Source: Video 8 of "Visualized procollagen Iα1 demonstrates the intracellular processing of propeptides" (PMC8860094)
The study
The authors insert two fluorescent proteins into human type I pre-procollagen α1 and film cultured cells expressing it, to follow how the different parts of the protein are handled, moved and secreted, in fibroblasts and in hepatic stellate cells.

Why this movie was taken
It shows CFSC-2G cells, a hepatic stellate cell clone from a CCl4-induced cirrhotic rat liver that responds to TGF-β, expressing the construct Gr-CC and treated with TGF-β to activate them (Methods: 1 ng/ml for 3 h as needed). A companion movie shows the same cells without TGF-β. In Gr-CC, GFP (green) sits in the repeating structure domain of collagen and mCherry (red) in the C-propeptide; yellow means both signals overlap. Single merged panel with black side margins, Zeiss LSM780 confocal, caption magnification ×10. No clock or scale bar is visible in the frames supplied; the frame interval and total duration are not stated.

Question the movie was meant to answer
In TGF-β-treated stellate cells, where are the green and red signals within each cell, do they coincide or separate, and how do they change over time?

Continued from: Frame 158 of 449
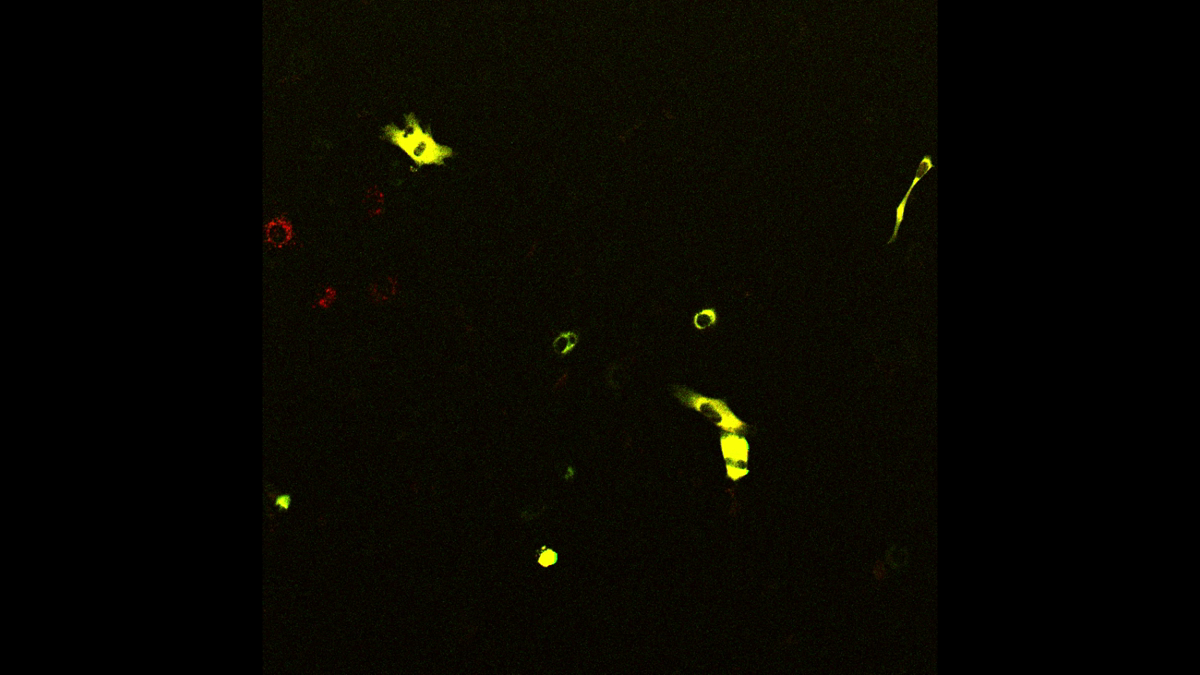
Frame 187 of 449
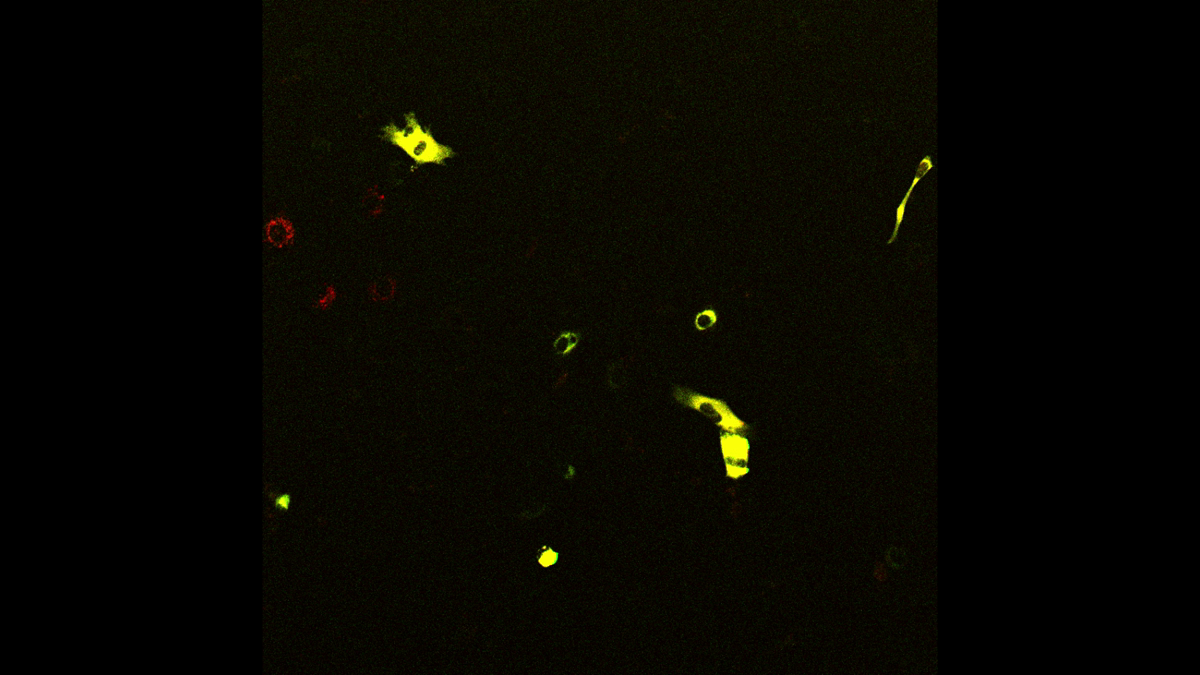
The stellate cells make one small collective adjustment, then hold still because the image is repeated, and their two procollagen tags stay together inside them.

The compact cell keeps its rounded body, and the dots at its former tip remain near it, around a small dark gap. Shed fragments would probably drift off, so a tethered bleb or a vacuole at the edge fits better, although stress or early death is still possible.

The very bright neighbour of the spindle cell has now drawn its free end in by about a third of its original length, while its far end has advanced along the spindle cell by less, so it is shortening as well as moving. Both dark pockets persist in its band. Its edge facing the spindle cell becomes speckled with small gaps, perhaps as membrane folds or contacts rearrange there, and the spindle cell's faint veil past that contact remains. The small ring cell's thin flank fills in, which suggests its ER is redistributing around the nucleus rather than being lost.

The mCherry-dominated cells rearrange their grains, one into a finer, more even ring, as mobile vesicles or a small focus change would. They still gain no GFP, and no secretion is resolvable.

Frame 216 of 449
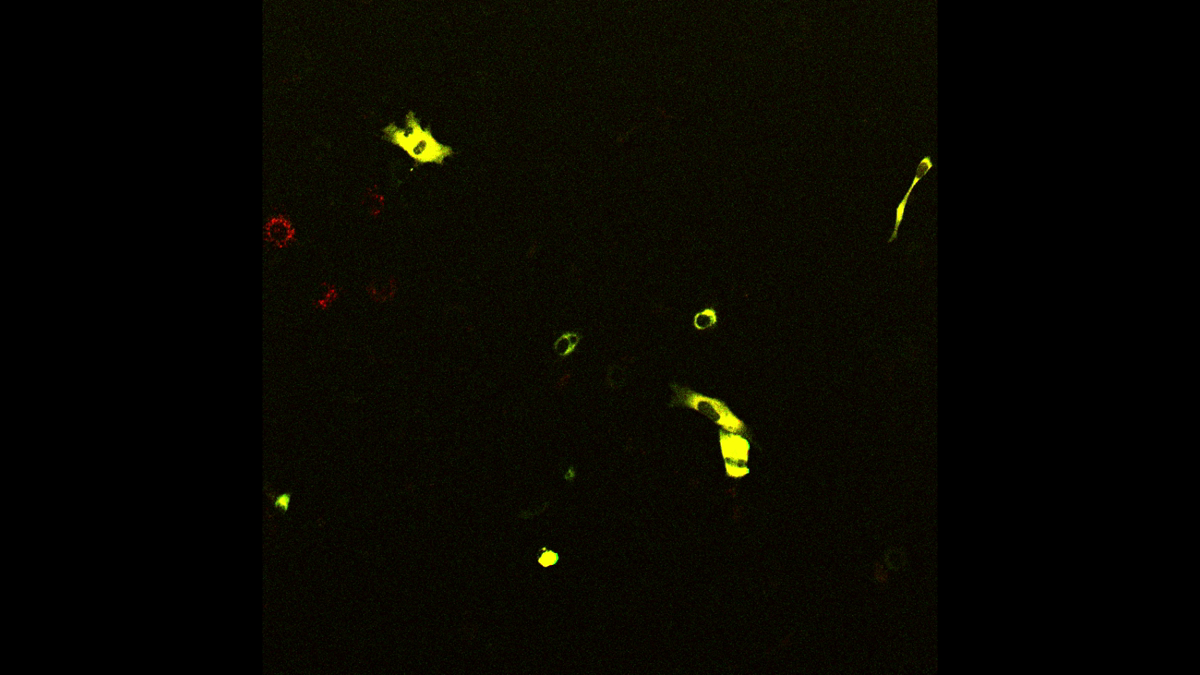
The spindle-shaped stellate cell spreads at both ends while keeping both procollagen tags in its body. Its faint outer process forks into a broader fan, and the veil past its contact with the very bright neighbour lengthens into a narrow streak along that cell's flank. Actin-driven protrusion with new adhesion would do this, the opposite of its earlier retraction, so this cell is probably probing rather than steadily contracting. Its nucleus also stands out as a larger, clearer oval, consistent with flattening, although a small focus shift could contribute to both changes.

The neighbour pauses: its free end holds its place after drawing in through several images. It keeps its two dark pockets, but the speckled edge at the contact smooths, so those gaps were temporary. The GFP-weighted cell closes its ring again around both dark spaces, which further favours reversible ER movement or refocusing over procollagen loss. The compact cell still holds its dots, arguing against rapid fragmentation.

The mCherry-dominated cells shuffle their grains without gaining GFP. No tag separation or secretion is resolvable, and the spreading cannot be assigned to TGF-β from this movie alone.

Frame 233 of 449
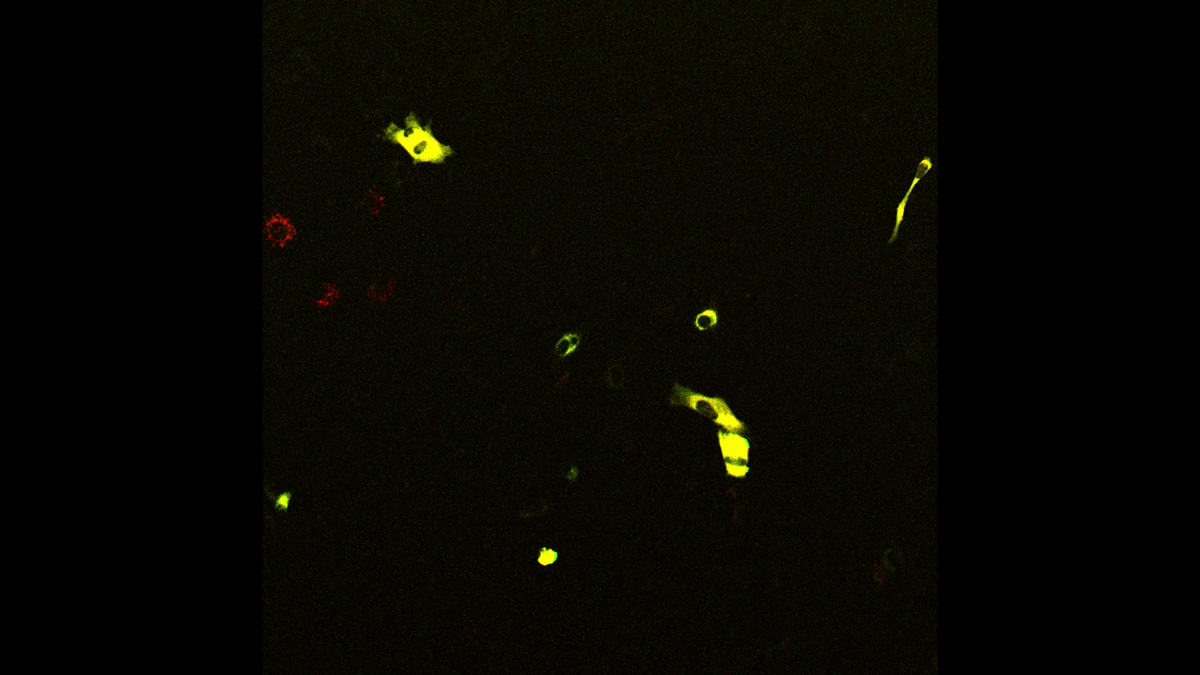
The stellate cells hold their procollagen in place while their edges and internal membranes shift a little. The spindle cell keeps its broad outer fan, so that protrusion has lasted, but the faint veil beyond its neighbour has largely faded and its nuclear clearing looks smaller. That end has probably drawn back or thinned, or moved slightly out of focus.

In the compact cell, the dots at the tip merge into a small notched crown on the body, and the gap beneath them shrinks. This favours a tethered bleb being drawn in over fragments being shed, though it does not show recovery.

The GFP-weighted cell keeps both dark spaces as tagged material gathers along one side of the nucleus, probably ER shifting. The dot beside the large spread cell is gone by the end, perhaps a retracted process or a vesicle leaving focus, so it is not evidence of secretion.

The mCherry-dominated cells again rearrange their grains without gaining GFP, and no cell visibly parts its two tags.

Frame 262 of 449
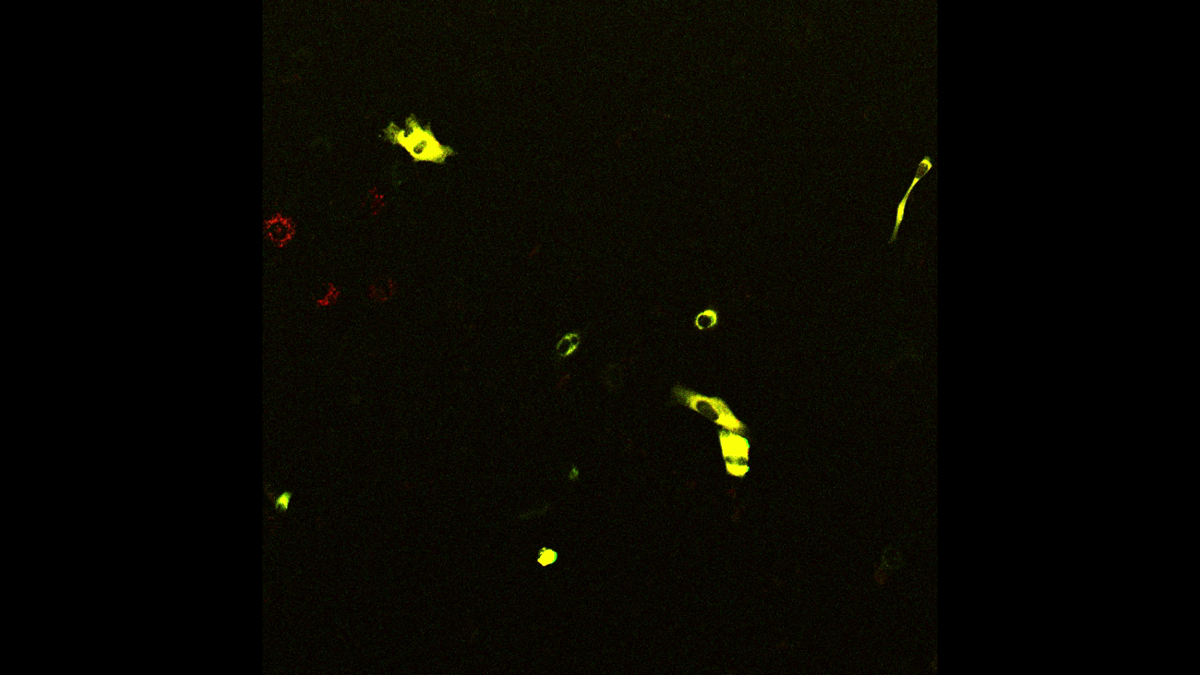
The stellate cells make only small adjustments around procollagen they still hold, all in one new image. The spindle cell's outer fan loses its forked edge and becomes a blunter, slightly narrower end, so the fork was temporary. Probing with partial retraction fits better than sustained spreading, although so thin an edge leaving focus would look alike. The faint ring-shaped cell nearby and a faint GFP-weighted patch beside the large spread cell stay about as weak as before, so neither shows new synthesis or loss.

The very bright neighbour keeps its position and both dark pockets, still in the pause that followed its withdrawal. The GFP-weighted cell keeps an uneven ring, heavier on one flank, around its two persistent dark spaces, again consistent with ER lying unevenly around a nucleus. The compact cell keeps an irregular tip without obvious fragmentation.

The mCherry-dominated cells shift their grains but gain no GFP, and neither tag separation nor secretion is resolvable.

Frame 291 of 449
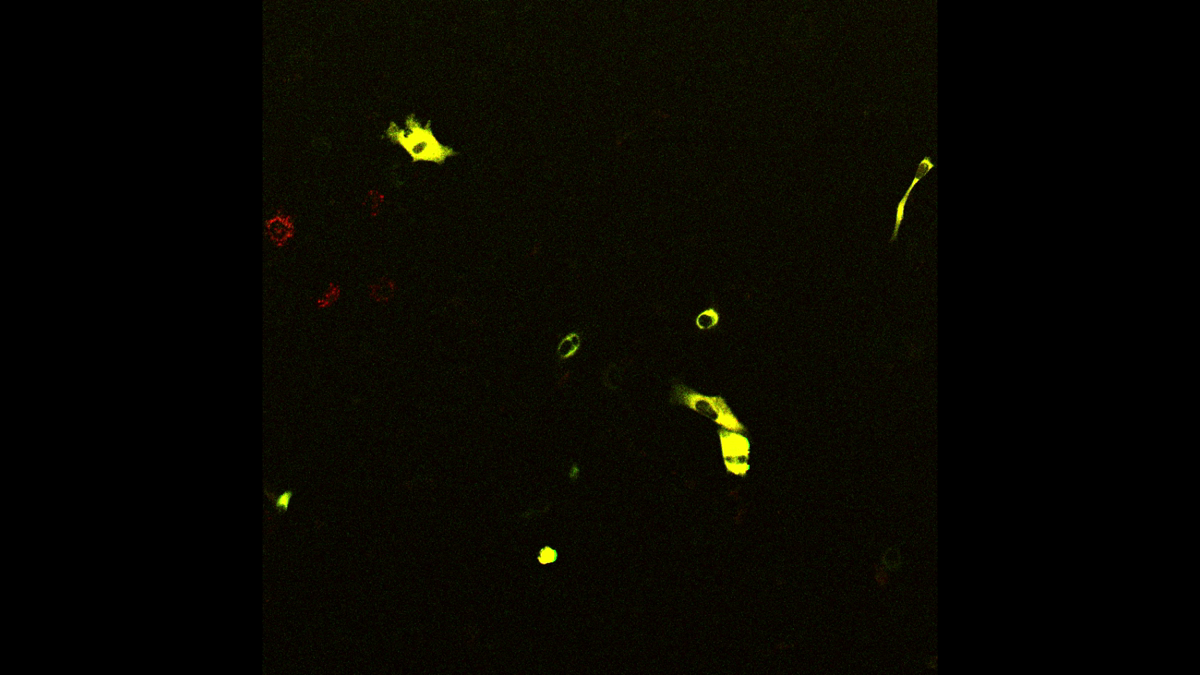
The spindle-shaped stellate cell forks its faint outer end again while keeping both procollagen tags in its body. The blunting I noted last time was therefore not a lasting retraction. The end probably extends and draws back repeatedly as actin protrusions form and release, although so thin an edge would also come and go with small focus shifts. Its very bright neighbour keeps its two dark pockets and begins to draw its free end in again after the pause.

The GFP-weighted cell first opens its ring widely on one side and then closes it in the next image, supporting reversible ER rearrangement or refocusing over procollagen loss. It is also becoming longer and narrower, so the whole cell is being stretched or is turning. In the large spread cell the nucleus is rotating within the cytoplasm, as nuclei can when motors or actin flow drag on them.

The compact cell fills in its irregular tip and becomes rounder without shedding visible pieces, which fits a bleb being absorbed but does not establish recovery. One mCherry-dominated cell gathers its grains into a fuller patch without gaining GFP. No cell visibly separates its tags or secretes them.

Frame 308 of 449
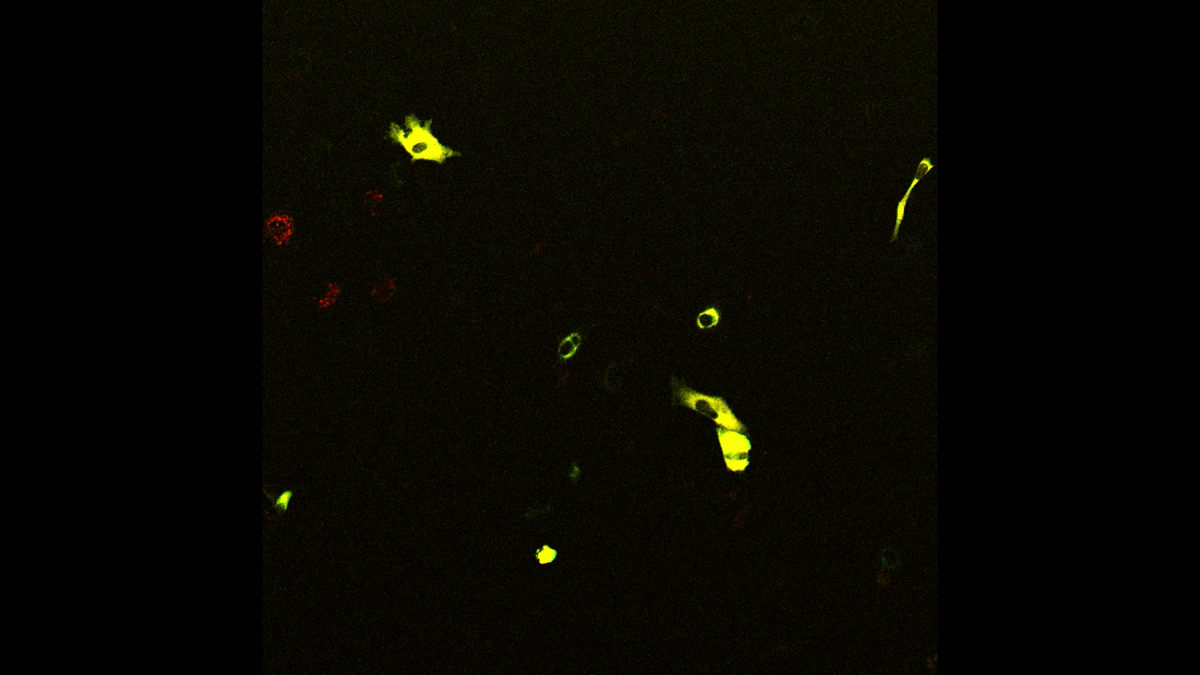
The compact stellate cell roughens its surface again: small dots and dark gaps reappear along the flank opposite its GFP-rich rim. This weakens my reading that its bleb was simply being absorbed. Renewed small blebs or edge vacuoles in a stressed cortex fit better, although the body stays whole and death is not shown.

The spindle cell sends a faint, narrow point from its outer fan, consistent with continued probing by actin protrusions or a small focus change. Its very bright neighbour has a rounder lower end, and its dark pockets give way to a thinner, more continuous band, so the ER or nucleus there is probably still shifting. The small ring cell gathers more procollagen on one flank, again suggesting ER redistribution.

One mCherry-dominated cell spreads its grains inward, making its central clearing smaller, as mobile vesicles or refocusing could do. It gains no GFP, and no cell visibly secretes procollagen or separates its tags.

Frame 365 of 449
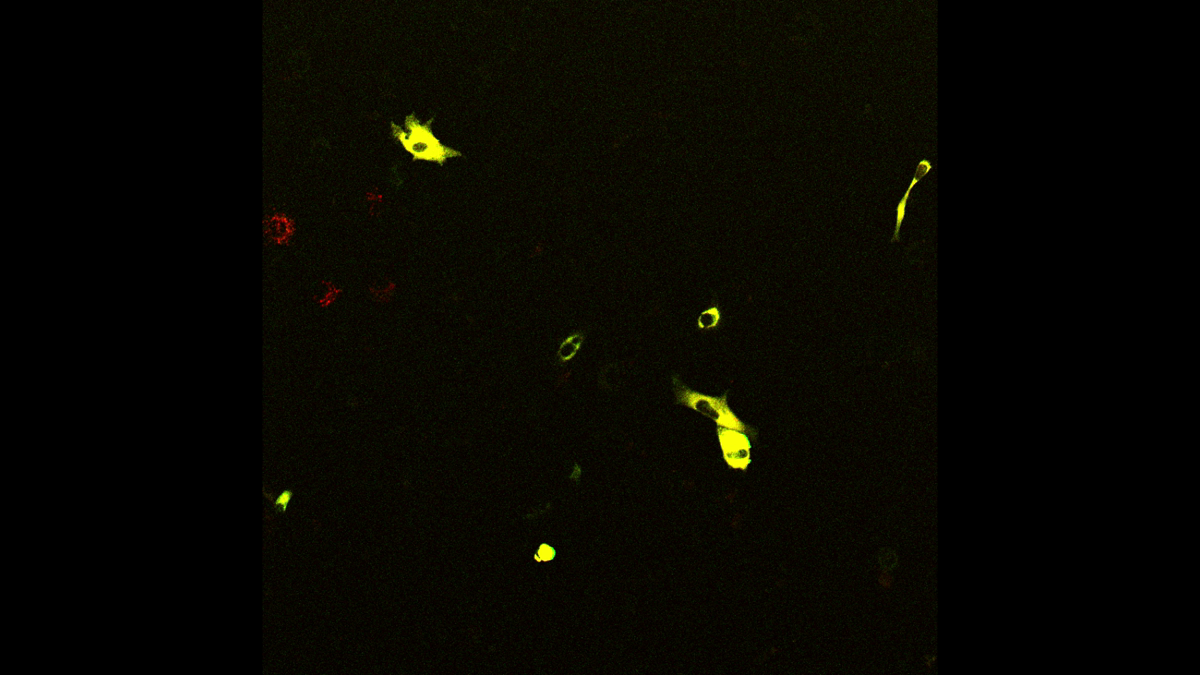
The spindle-shaped stellate cell becomes more protrusive while keeping both procollagen tags in its body. A faint veil first returns past its contact with the very bright neighbour and grows, then a pointed spike rises from its flank and its outer end narrows. Return of the veil favours repeated actin protrusion, perhaps with adhesions pulling the membrane between them into points. The small ring cell also becomes more angular, and the large spread cell's lobes sharpen, so edge remodelling is not confined to one cell. The spread cell's oval nucleus keeps turning, by about 20° here, which a focus change could not produce.

The neighbour draws in further and its signal now merges with the spindle cell's along the contact. Of its two dark pockets one shrinks, leaving a rounder clearing, probably the nucleus. The GFP-weighted cell goes on lengthening.

The compact cell smooths its ragged flank, then forms a small lobe at its base, consistent with renewed blebbing. The mCherry-dominated cells' grains look more strand-like, perhaps aligned vesicles or tubular organelles, but gain no GFP. No secretion or tag separation is resolvable.

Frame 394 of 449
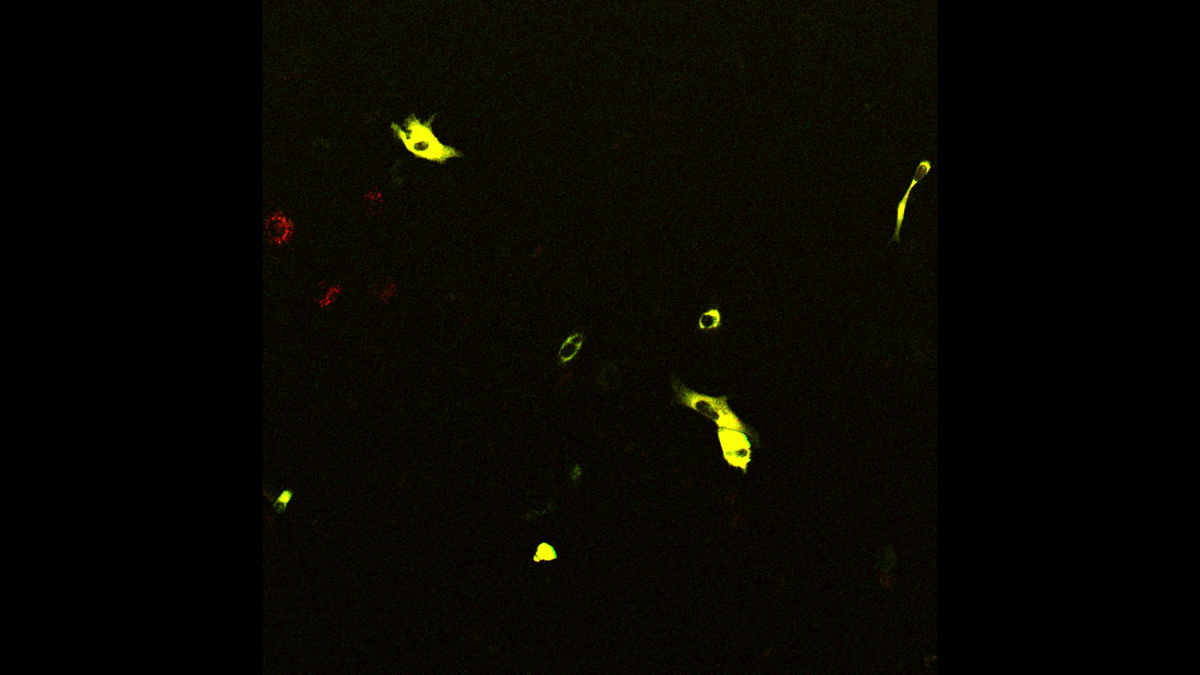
The stellate cells keep remodelling their edges around retained procollagen. The very bright neighbour of the spindle cell draws its rounded lower end into a short, narrow tip, late in the interval, as a new protrusion or a trailing adhesion would do, and its pocketed clearing becomes a single irregular one. The spindle cell's flank spike blunts while its veil past the contact persists, so the spike was brief but the veil is holding. The small ring cell rounds up again, so its angular shape was also temporary.

The compact cell keeps its basal lobe over a flatter base, without shedding pieces. In the small capped cell at the edge of the field, signal concentrates at one end and leaves a dimmer, GFP-weighted remainder, probably ER shifting or tilting out of focus rather than cleavage.

Among the mCherry-dominated cells, one arc of grains blurs into a diffuse patch, consistent with vesicles dispersing or defocusing, and the strand-like look I noted is therefore not stable there. None gains GFP, and no secretion is resolvable.

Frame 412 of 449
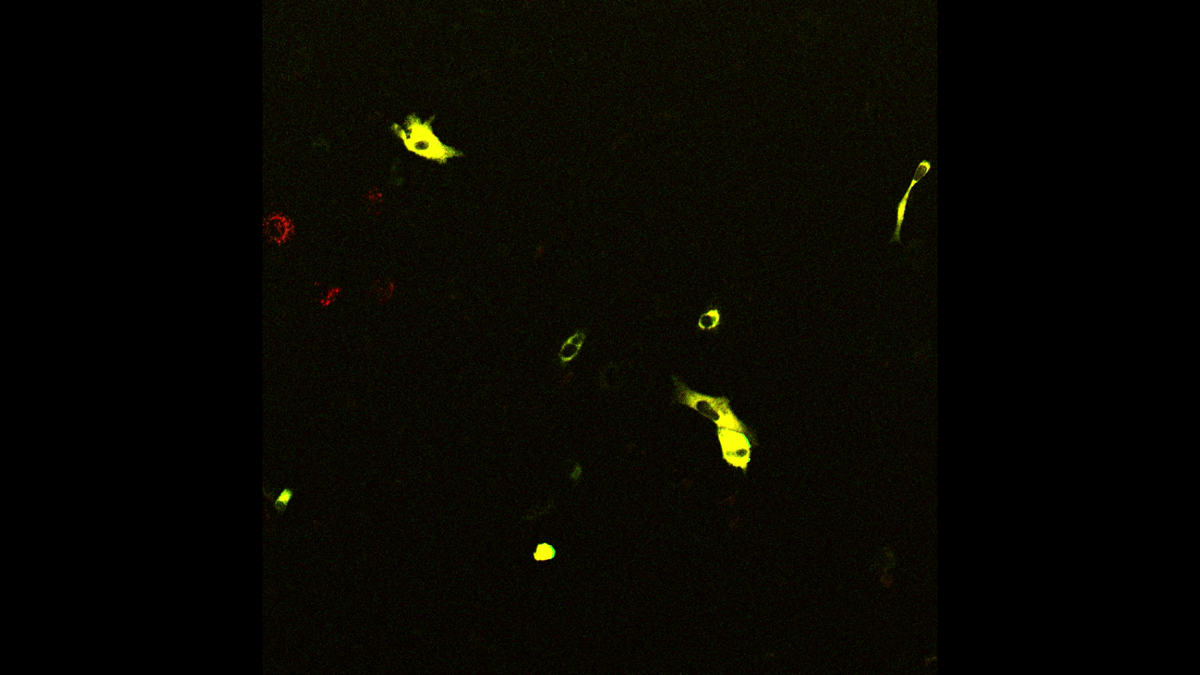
The stellate cells make one small collective adjustment and then hold still because the image is repeated, with procollagen retained throughout. The compact cell takes its basal lobe back into a rounder body with a flat base and sheds no visible piece. This reversal fits a bleb retracted by its actin cortex, although tilting of a loosely attached cell could look similar. The spindle cell's very bright neighbour blunts the bright part of its lower tip but keeps a faint thin point of nearly the same reach. That fits a retraction fibre or slender protrusion still anchored to the dish while the cytoplasm draws back from it. The spindle cell's veil past the contact is still there.

In the GFP-weighted cell, which is longer again, tagged material between the two dark spaces becomes clearer, consistent with ER lying between a nucleus and a vacuole or nuclear lobe.

The mCherry-dominated cell whose grains had blurred shows an arc again on one flank, which favours refocusing or vesicle movement over degradation of its contents. None of this group gains GFP, and no secretion or new tag separation is resolvable.

